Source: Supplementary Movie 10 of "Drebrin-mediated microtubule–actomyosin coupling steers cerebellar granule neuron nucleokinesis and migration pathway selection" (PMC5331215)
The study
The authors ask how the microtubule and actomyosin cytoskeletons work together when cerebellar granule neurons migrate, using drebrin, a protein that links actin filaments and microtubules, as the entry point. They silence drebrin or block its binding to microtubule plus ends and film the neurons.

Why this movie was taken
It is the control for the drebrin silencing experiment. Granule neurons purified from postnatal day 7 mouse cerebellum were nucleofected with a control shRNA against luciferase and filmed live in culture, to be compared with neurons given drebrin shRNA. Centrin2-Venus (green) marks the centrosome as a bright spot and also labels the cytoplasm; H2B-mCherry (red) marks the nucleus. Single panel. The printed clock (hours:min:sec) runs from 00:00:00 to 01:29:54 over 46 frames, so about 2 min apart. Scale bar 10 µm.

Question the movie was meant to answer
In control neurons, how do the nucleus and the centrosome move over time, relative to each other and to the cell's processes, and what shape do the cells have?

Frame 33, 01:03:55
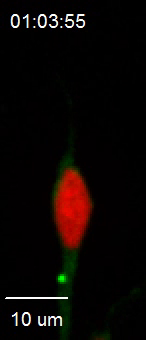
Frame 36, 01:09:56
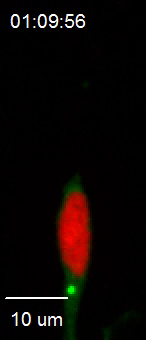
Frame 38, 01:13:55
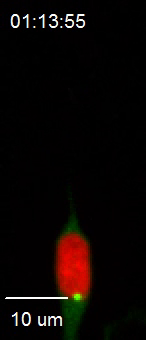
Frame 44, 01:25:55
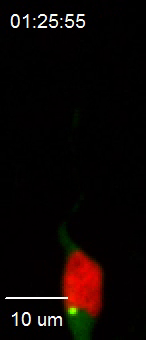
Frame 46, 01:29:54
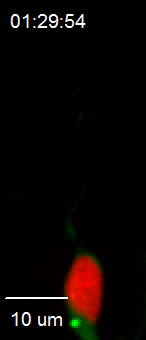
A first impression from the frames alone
The nucleus shortens from both ends, then its front folds into a deep notch with the centrosome at the apex, in a control cell. Seen: after the fastest nuclear advance, the nuclear front retreats (about 1.5 µm between 01:18 and 01:22) while the rear creeps forward. The nucleus shortens to about 9 µm and broadens to about 7 µm. The front becomes concave, and at 01:24 it carries a notch over 1 µm deep with Centrin2-Venus at its apex and cytoplasm filling it. At 01:26 a shallower notch persists although the centrosome has moved onto the adjacent lobe. My notes say the paper's drebrin shRNA movie shows a centrosome at a concave nuclear flank, so a similar shape can also arise with drebrin intact, but briefly and reversibly. Inference: the nucleus is squeezed between a rear push and resistance at the process mouth, and perinuclear microtubules or actomyosin indent it. The silenced phenotype might then be a prolonged normal state rather than an abnormal one.

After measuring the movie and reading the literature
Centrosome sits in a brief nuclear notch
In one normal migrating cerebellar neuron the nucleus pauses, becomes shorter and wider, and in two successive frames has a clear notch, up to 1.4 micrometres deep, in its front at or near the centrosome; dents near the centrosome also appear in all five other movies opened, controls included, but what makes them is untested.

What could not be tested comes first: no lamina, microtubule, actin or motor readout exists here, frames are 2 min apart, and nuclear rotation was not tracked. The force behind the notch is inference.

The shape itself is real, but it is one event in one nucleus. After its fastest step (frames 36-38) the upper control neuron's nucleus pauses for about ten minutes. Its front falls back 1.7 µm while its rear creeps 0.8 µm; it becomes shorter (10.9 to 8.8 µm) and wider (5.6 to 6.9 µm) at nearly constant projected area. A front dent of about 0.5 µm at 01:18-01:22, no deeper than background defects of this nucleus (up to 0.48 µm), becomes 1.4 µm at 01:24 and 0.8 µm at 01:26, and is gone by 01:28. The two clear frames hold at every threshold and in the red channel alone. The pocket carries cytoplasm-level green, even in frame 44 when the centrosome has left the apex. The centrosome is at the apex in 2 of 5 frames.

Dents near the centrosome occur in 5 of 5 other movies. Frames with a dent over 0.6 µm have the apex within 1.7 µm of the centrosome in 31/34 (shRNA), 14/19 (EB1M), 45/52 (EB3M), 20/29 (Siah2+NxN) and 20/65 (LacZ; 20/41 after excluding misdetected centrosomes), against 9-12% by chance. So the shape arises with drebrin intact, but 'briefly' is not a rule in controls: LacZ reaches 2.5 µm. EB3M reaches 3.9 µm. One to a few cells per movie allow no ranking, so 'prolonged normal state' is untested.

Contact alone does not make a notch: of four runs with the centrosome at or over the front of the main nucleus, one produced it. Small concavities also occur 8-11 µm from the centrosome (frames 17, 25). The squeeze model is weakened by a process base twice its width in frames 29-35, yet the process remains narrower than the nucleus, so it is not excluded. Rotation is live, because granule cell nuclei rotate often.

Fig. 5, Fig. 8 and Supplementary Fig. 2 plot positions, efficiency, MSD and velocity, not nuclear shape, and keyword reading of text, supplement and reviews found no mention. The nearest paper opened, PMC7080992, gives nuclear rotation, deformation and point forces on the envelope in these cells. What remains as new is the co-location of a front notch with the centrosome. I rate it real, modest, a new case of a known kind.

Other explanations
1. Squeeze between a rear push and resistance at the process mouth, about 20%. For: the nucleus shortens and widens at constant area while the front retreats; the process (4.3-5.4 µm at 0.3 µm ahead) is still narrower than the nucleus (5.6-6.9 µm). Against: the process base is then about twice as wide as in frames 29-35 (2.1-2.7 µm), and the rear moves only 0.8 µm in frames 40-42. Recoil of a stretched nucleus fits the shortening as well. The near-nucleus width may be inflated by the cell's shoulders.
2. Rotation of an already grooved nucleus bringing its bay into view, about 15%. For: the axis tilts in frames 39-42, granule cell nuclei are reported to rotate often. Against: no concavity over 0.48 µm in frames 1-38. Not tested by texture tracking.
3. Chromatin-free zone inside a smooth lamina, about 5%. Against: pocket green matches cytoplasm, not nuclear core. Not excluded without a lamina label.
4. Optical or display artefact, about 5%. Against: red-channel notch, stable over thresholds, present in frame 44 with the centrosome displaced. Whether the movie is a projection or one plane is not stated.

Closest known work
Nearest opened: PMC7080992 (passages read), a review: migrating granule cell nuclei rotate often and deform extensively in constrictions; perinuclear microtubules attach and detach, and kinesin and dynein are proposed to exert transient forces at small points of the envelope. Same cell type, and a mechanism that would allow local dents. What is left as new: the co-location of a transient front notch with the centrosome, which the passages returned do not describe.
PMC11310688 (abstract; keyword search): Nesprin-2, kinesin-1 and dynein on granule cell nuclei; no match for indent, deform or invaginat.
PMC4289176 (abstract; keyword search): myosin II and organelle positioning before granule neuron nucleokinesis; no match for deformation words.
PMC12697561 (passages read): non-centrosomal microtubules embedded in nuclei and nuclear grooves in Drosophila epithelium; different cell, not centrosomal.
PMC9376816 (abstract only): deep local nuclear invaginations around slender external obstacles; not centrosomal.
From memory, not tested: a centrosome in a nuclear bay is familiar in kidney-shaped nuclei of other cells.

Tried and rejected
Threshold, saturation, repeated-frame and scale-bar effects. Strong narrow-mouth squeeze: weakened by a wide process base, not excluded. 'Specific to drebrin loss': rejected, as LacZ, EB1M and rescue cells also dent. Ranking conditions by dent depth: dropped, one to a few cells per movie and LacZ reaches 2.5 µm. LacZ auto-tracking is contaminated by a bright crossing fibre and overlapping nuclei; scale of Movies 12 and 13, where no bar is seen, is assumed equal. Rotation was not tested.

